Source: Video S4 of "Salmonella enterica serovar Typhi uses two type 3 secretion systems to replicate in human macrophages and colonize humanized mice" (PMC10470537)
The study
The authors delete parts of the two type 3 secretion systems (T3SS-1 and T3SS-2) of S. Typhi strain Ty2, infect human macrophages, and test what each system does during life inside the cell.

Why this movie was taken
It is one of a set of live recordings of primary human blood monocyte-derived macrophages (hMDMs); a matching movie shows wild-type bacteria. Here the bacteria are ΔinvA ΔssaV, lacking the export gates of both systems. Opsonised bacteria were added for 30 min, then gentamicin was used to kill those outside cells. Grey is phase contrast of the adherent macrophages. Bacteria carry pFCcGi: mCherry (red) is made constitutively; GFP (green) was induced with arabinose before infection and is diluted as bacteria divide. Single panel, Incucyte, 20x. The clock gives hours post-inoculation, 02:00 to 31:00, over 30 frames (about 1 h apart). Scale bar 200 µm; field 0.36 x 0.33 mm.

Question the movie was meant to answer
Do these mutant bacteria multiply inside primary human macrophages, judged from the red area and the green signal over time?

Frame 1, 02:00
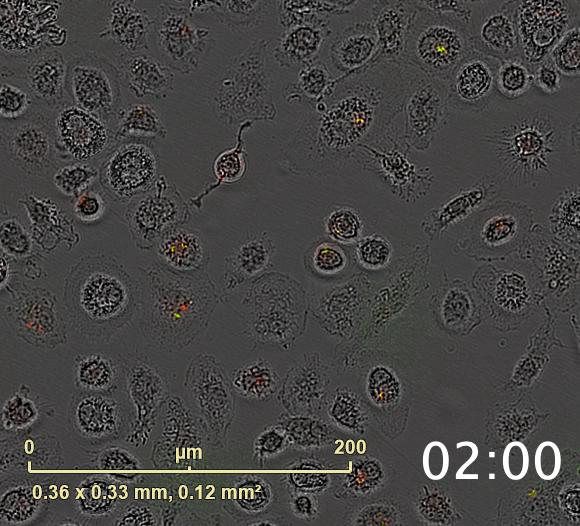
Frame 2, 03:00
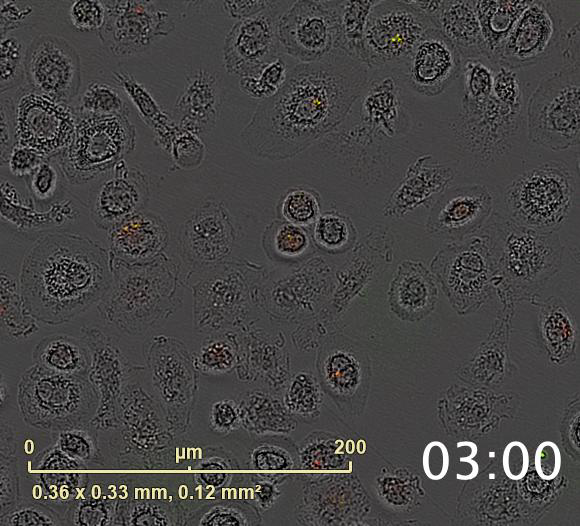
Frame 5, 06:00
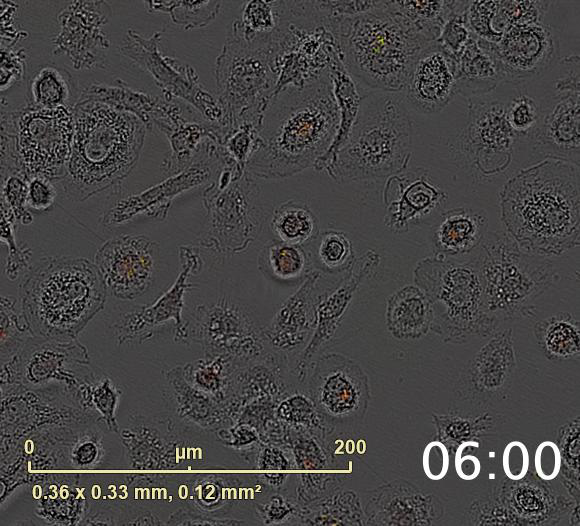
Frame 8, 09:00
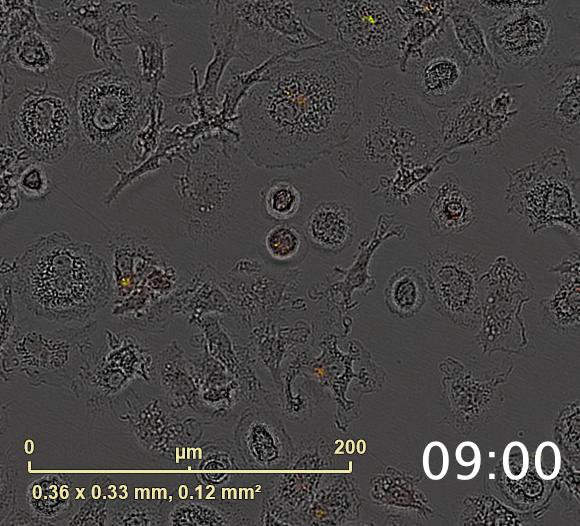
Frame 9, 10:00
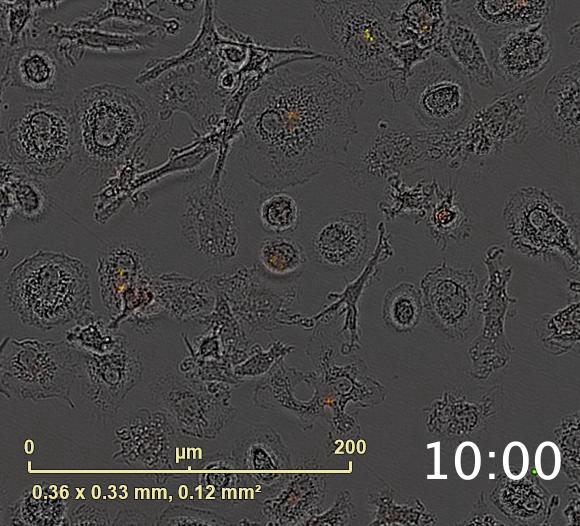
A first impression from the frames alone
Macrophages converge in a star near the place where an infected host collapsed into a pale ghost. The frames show a long-processed host with a faint mCherry tint at 02:00, a pale rounded body near its place at 03:00 and 04:00 with an elongated macrophage against it at 03:00, and no such body at 05:00. From about 06:00 several spindle macrophages are arranged radially with tips meeting roughly one cell width away. The star lasts until about 12:00, while much of the rest of the field shows no such array. Dying cells are known to release nucleotides and other find-me cues and to be removed by efferocytosis. It is inference that the ghost attracted these cells or was eaten by them; my notes described each part but did not link them. If true, one early death would reorganise neighbours for hours after the corpse has gone.

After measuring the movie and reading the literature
Macrophages remove a collapsed cell, then gather elsewhere
One infected macrophage seems to collapse and be taken up by a neighbour within about three hours, but the star of macrophages seen afterwards is centred about 38 micrometres away on a different compact cell, and the cells point at the old site no better than at many random places.

What could not be tested comes first: the movie has one frame before the collapse, no death dye, hourly sampling and no uninfected control. The case is one ghost and one star.

The field jumps between frames, so I registered the movie. The pale body at 03:00 and 04:00 lies within about 3 µm of where the long-processed, faintly red host stood at 02:00, so it is very probably that host's remnant. A spindle macrophage touches it at 03:00 and a second neighbour at 04:00. At 05:00 its place is nearly bare, and a round, faintly red-tinged body lies in the spindle cell's tip. The simplest reading is engulfment of a dead host. Death and internalisation are inferred, and the red trace is weak because red falls across the field after frame 1. Re-spreading of the host remains possible.

The star begins at 06:00, centred 38 µm from the ghost site. At that time all four hand-marked axes pass within 4 µm of the centre; three miss the ghost site by 28-39 µm. Random nearby points fit the axes as well as the ghost does in 35%, 57% and 23% of draws at 06:00, 07:00 and 08:00, so the cells do not point at it in particular. Against my own reading, the centre is special only at 06:00 (0.1%, then 10% and 13%), and at 08:00 two of three axes pass slightly nearer the ghost site. The centre was bare through 05:00; then a compact cell appears there as a similar one leaves a place about 33 µm away. That they are one cell is inferred; why neighbours meet there is untested.

In the same movie neighbours crowd a compact infected cell at 06:00-08:00 with no ghost seen there. In the wild-type hMDM movie, one ghost persists from 03:00 to at least 15:00 and draws only one or two cells, while a star forms elsewhere from 09:00 without a visible ghost. Thus 0 of 1 comparable movies repeats the link.

The source text, Figs 1 and 2 and the text of Figs S1-S3 do not report it. The nearest paper opened shows human macrophages taking up dead Mtb-infected macrophages (PMC5319838). What remains is at most one instance of a known event with a T3SS-null S. Typhi strain. Imaging every few minutes with a death dye, following the compact cell at the star's centre, would decide.

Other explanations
(a) A cue from the ghost organises the star. For: nearness in time and place, two early contacts, one tip at the ghost site. Against: axes fit the ghost site no better than chance points; the wild-type ghost persists from 03:00 to at least 15:00 and draws one or two cells, while a star forms at its left side from 09:00 with no ghost seen. About 10%.
(b) The compact cell at the centre is itself dying or loaded with debris and is the target. For: dark and compact, and later clusters often hold a compact infected cell. Against: it seems to have walked there, and no death dye. About 25%, overlapping with the best explanation.
(c) The pale body re-spread as a living cell, so that the faintly red cell at 06:00-08:00 is the first host. For: faint red, within about 20 µm. Against: at 05:00 it lies inside the outline of the contacting cell. About 20%.
(d) Stage jump or display artefact: excluded for the positions by registration.

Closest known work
Nearest: PMC5319838 (opened at passages), time-lapse of primary human macrophages taking up dead Mtb-infected macrophages. Same: human macrophages engulf a dead infected one. Differs: pathogen, and the eaters then die. Left as new: at most one instance with a T3SS-null S. Typhi strain.
PMC7612538 (opened at passages): fly macrophages migrate to apoptotic cells, and several are often needed for one corpse; in vivo, reporter proven, within minutes.
PMC4786427 (opened at passages): Francisella and S. Typhimurium pass between macrophages on contact, donors staying alive; human MDM tested for Francisella.
PMC3019512 (search abstract only): dying M. marinum-infected macrophages recruit others that eat the remnants.
PMC11005419 (opened at passages): S. Typhi causes little apoptosis in human macrophages; no corpse uptake in those passages.

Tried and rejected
Tests that could not be run: back-tracking before collapse (one earlier frame only), an uninfected movie, a death dye, minute-scale tracking, and a systematic count of stars at random places. Run and against the ghost link: random-point axis test. Run and against my own centre: it is not special at 07:00 and 08:00. Rejected: loss of red as proof of lysis, since red falls field-wide and in another infected cell; later red as proof of bacterial transfer (coarse colour blocks); star as a jump artefact; THP-1 movies as controls. Side lead, n = 1, wild-type hMDM movie: a yellow bacterial spot in a host that empties into a ring is next seen at the base of, then within, a neighbouring mCherry-rich macrophage, about 42 µm away one hour later (registered (423,157) to (453,97); area 54 and 56 px). It suggests, but hourly frames do not prove, passage with a collapsed host's contents.

